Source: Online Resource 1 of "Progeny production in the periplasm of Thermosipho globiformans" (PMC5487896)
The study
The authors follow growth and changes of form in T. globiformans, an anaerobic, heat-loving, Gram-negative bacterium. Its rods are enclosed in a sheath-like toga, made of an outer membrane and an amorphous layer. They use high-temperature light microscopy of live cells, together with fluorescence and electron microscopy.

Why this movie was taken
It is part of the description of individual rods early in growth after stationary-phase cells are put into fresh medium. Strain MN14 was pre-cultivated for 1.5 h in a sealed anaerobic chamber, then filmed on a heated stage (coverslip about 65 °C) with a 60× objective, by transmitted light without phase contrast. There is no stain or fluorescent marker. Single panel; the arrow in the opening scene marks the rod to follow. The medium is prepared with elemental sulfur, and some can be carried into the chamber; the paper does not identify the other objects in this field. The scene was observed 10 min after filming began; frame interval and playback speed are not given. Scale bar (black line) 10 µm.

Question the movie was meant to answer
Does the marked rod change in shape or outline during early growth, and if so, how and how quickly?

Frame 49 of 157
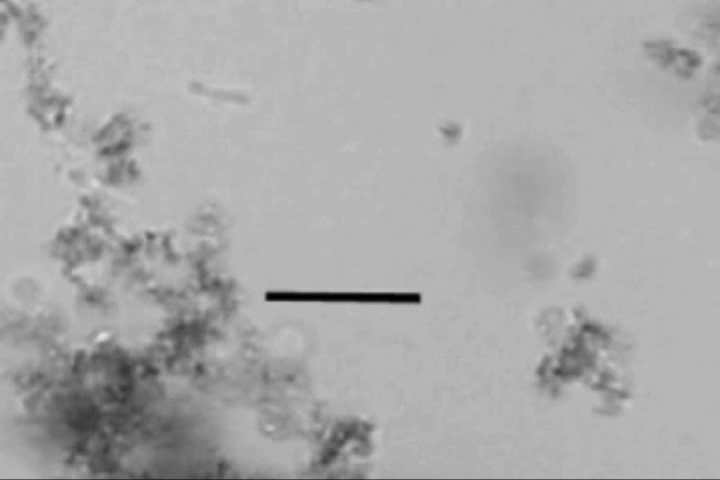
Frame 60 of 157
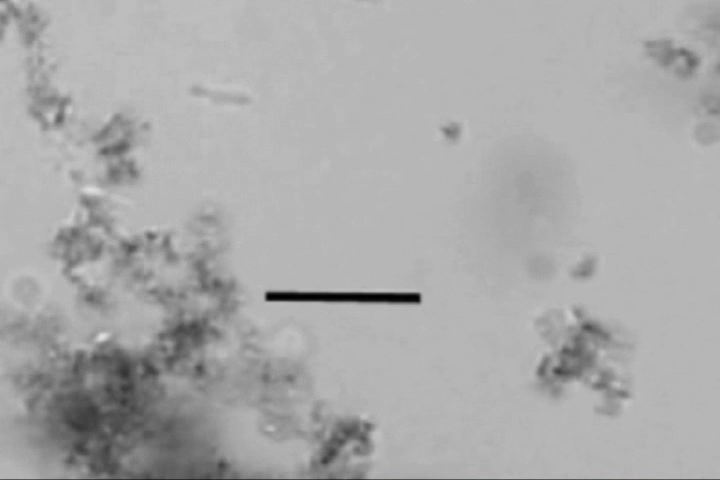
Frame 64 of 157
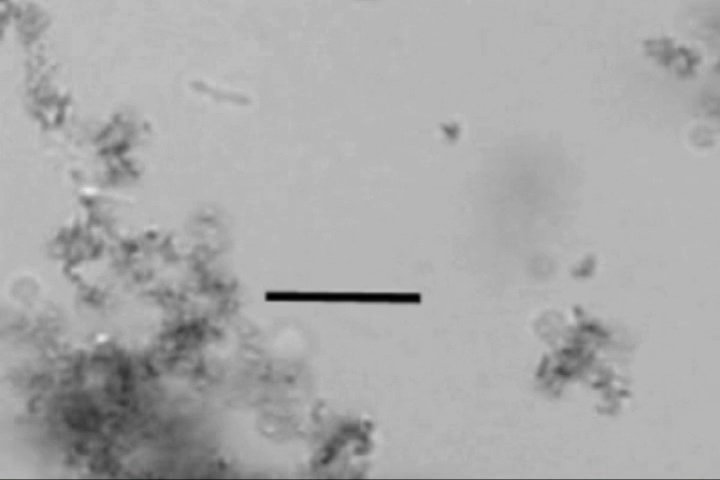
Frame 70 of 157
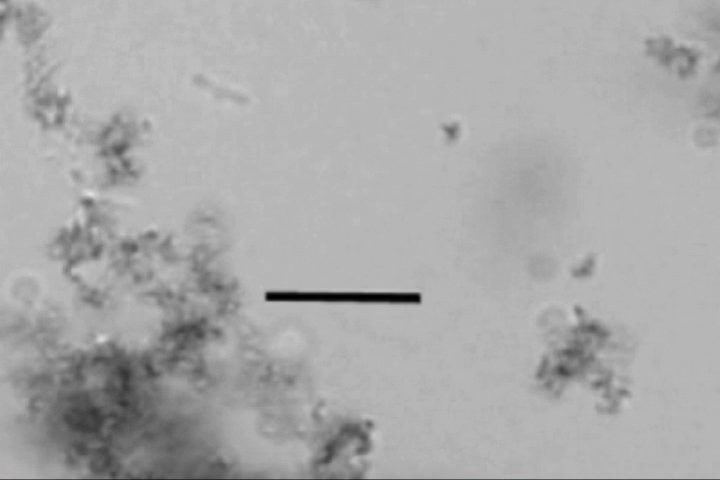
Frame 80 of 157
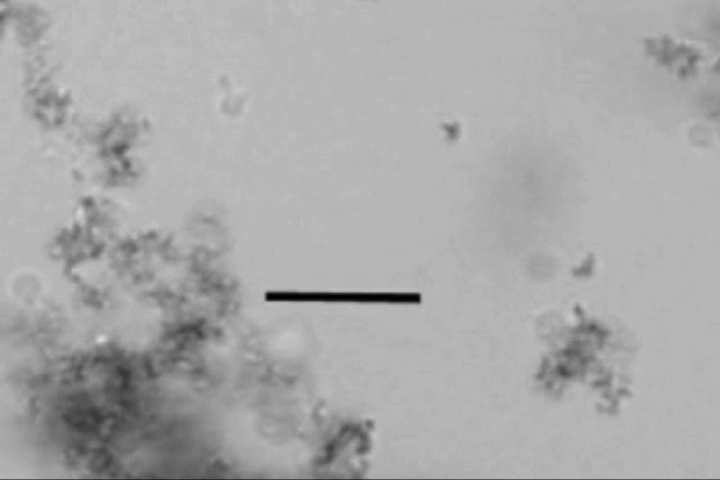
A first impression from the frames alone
The rod converts to a rounded body through a one-sided mid-cell bulge, not from a pole and not by symmetric swelling. Seen: the outline shows no resolvable change for about 65 frames. A local shoulder then appears near mid-cell on one flank, becomes a bump (frames 71-76), and by frame 80 is a rounded body carrying two short arms. Known: in this order the toga typically balloons at the poles, and walled rods normally lose shape where peptidoglycan is cut or weak. Inference: a single lateral weak point, perhaps a site of wall insertion or a future division site, gave way past a threshold. A one-sided mid-cell start differs from polar toga ballooning and from gradual rounding of the whole cell.

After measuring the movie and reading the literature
A rod-shaped bacterium balloons from its side
In the one rod whose change was filmed from the start, a small swelling already present near its middle pushed out to one side and the cell became round, which is the event the authors filmed and drew.

What opens in the cell envelope cannot be tested here: nothing in this movie labels wall or membrane. What can be seen is one rod changing shape, in the only onset filmed (1 of 1).

For the first 60 frames that rod keeps an end-to-end length of 4.07 ± 0.11 µm. It is not a plain rod. It has a thin neck about a third of the way from its left end, a thicker knot at mid-length, and a slight bow toward the scale-bar side. A faint shoulder in frames 64-70 is within about three standard deviations of the earlier outline. The outline clearly changes by frames 71-73. At frame 71 one threshold shows both edges moving about equally, so one-sidedness is firm only from frame 73, when the lower edge is out by 0.5-0.6 µm; it reaches 0.9-1.0 µm at frame 78 while the upper edge stays within 0.13 µm. By frame 80 the cell is a rounded body with two short arms, which later mostly disappear. Neither end starts the change.

Artefacts do not explain it well. The field is steady to about half a pixel through frame 100. Focus shifts slightly at the onset and only partly returns, but the rod never regains its shape. No particle is seen approaching in plane. Timing rests on about nine distinct images over frames 71-80, with no stated interval.

The best explanation is already in print. The authors tracked knotty rods, where they believe the amorphous layer under the outer membrane is loosened, and report that the knots abruptly inflate, citing this movie. Their Figure 1 draws the balloon on the flank, with cells passing into it. Online Resource 2 is similar, but its swelling is present from frame 1, its arms persist, and it could be two joined rods. The other four movies show finished spheroids. The rounded body measured about 1.3 µm late, against about 2 µm in the paper; I may have measured only its dark part.

The reader's local weak point fits. A peptidoglycan gap at a growth or division site is untested, and the paper says it is unclear whether the amorphous layer contains peptidoglycan. Polar toga ballooning is the normal loose envelope, not this conversion. Elsewhere, E. coli L-forms swell from the cell centre and B. subtilis L-forms may escape from mid-cell or poles.

The paper passages read do not count where balloons arise. One filmed onset cannot supply that count. Interest is low.

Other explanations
1. Peptidoglycan breach at a wall-insertion or division site (the reader's inference): 15% as an added cause, overlapping the leading explanation. For: mid-rod position. Against: nothing labels wall; AL loosening suffices; whether the AL contains peptidoglycan was unclear to the authors. Untested.
2. Folding at a hinge, or out-of-plane rotation: 8%. For: the rod is bowed, its projected length falls, and the arms later meet at an angle. Against: the upper edge stays put in frames 73-78 while a third dark globule appears below it, and the end state is a round body.
3. Arriving particle or vesicle: 2%. Nothing approached in plane in frames 55-75; arrival from out of focus is not excluded by tracking, but the rod itself is consumed.
4. Focus or compression artefact: 3%. A small focus change coincides and only partly reverses; the shape does not revert at all.

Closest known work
Nearest: PMC5487896 (opened; the source), same movie and event, with text and a lateral drawing. Left as new: only the edge-displacement numbers for one rod.
PMC3387000 (opened, passages): Thermotogales toga balloons at the poles; an ordinary polar periplasm rather than rod-to-spheroid conversion.
PMC7991099 (opened, passage): E. coli with wall inhibitors in hypertonic medium swells from the centre of the cell into L-forms; drug-induced.
PMC10272550 (opened, passages): B. subtilis L-forms can escape from polar or approximately mid-cell sites while the cell stays roughly cylindrical; Gram-positive.
PMC8372035 (opened, passages): E. coli under cephalexin, membrane bulge modelled through a wall hole; ends in lysis.
Kuwabara et al. 2011 (knotty rods) was not opened; known only as cited in the source.

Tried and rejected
Focus drift as the cause: a small shift found at onset, only partly reversed, but the shape never reverts. Stage drift: negligible through frame 100. Approaching particle: none in plane. Featureless rod before the event: rejected, neck and knot are measurable. Secure onset at frame 66: rejected. Paper's ~2 µm balloon size: not reproduced. Frames 99-100 differ in brightness, after the event.

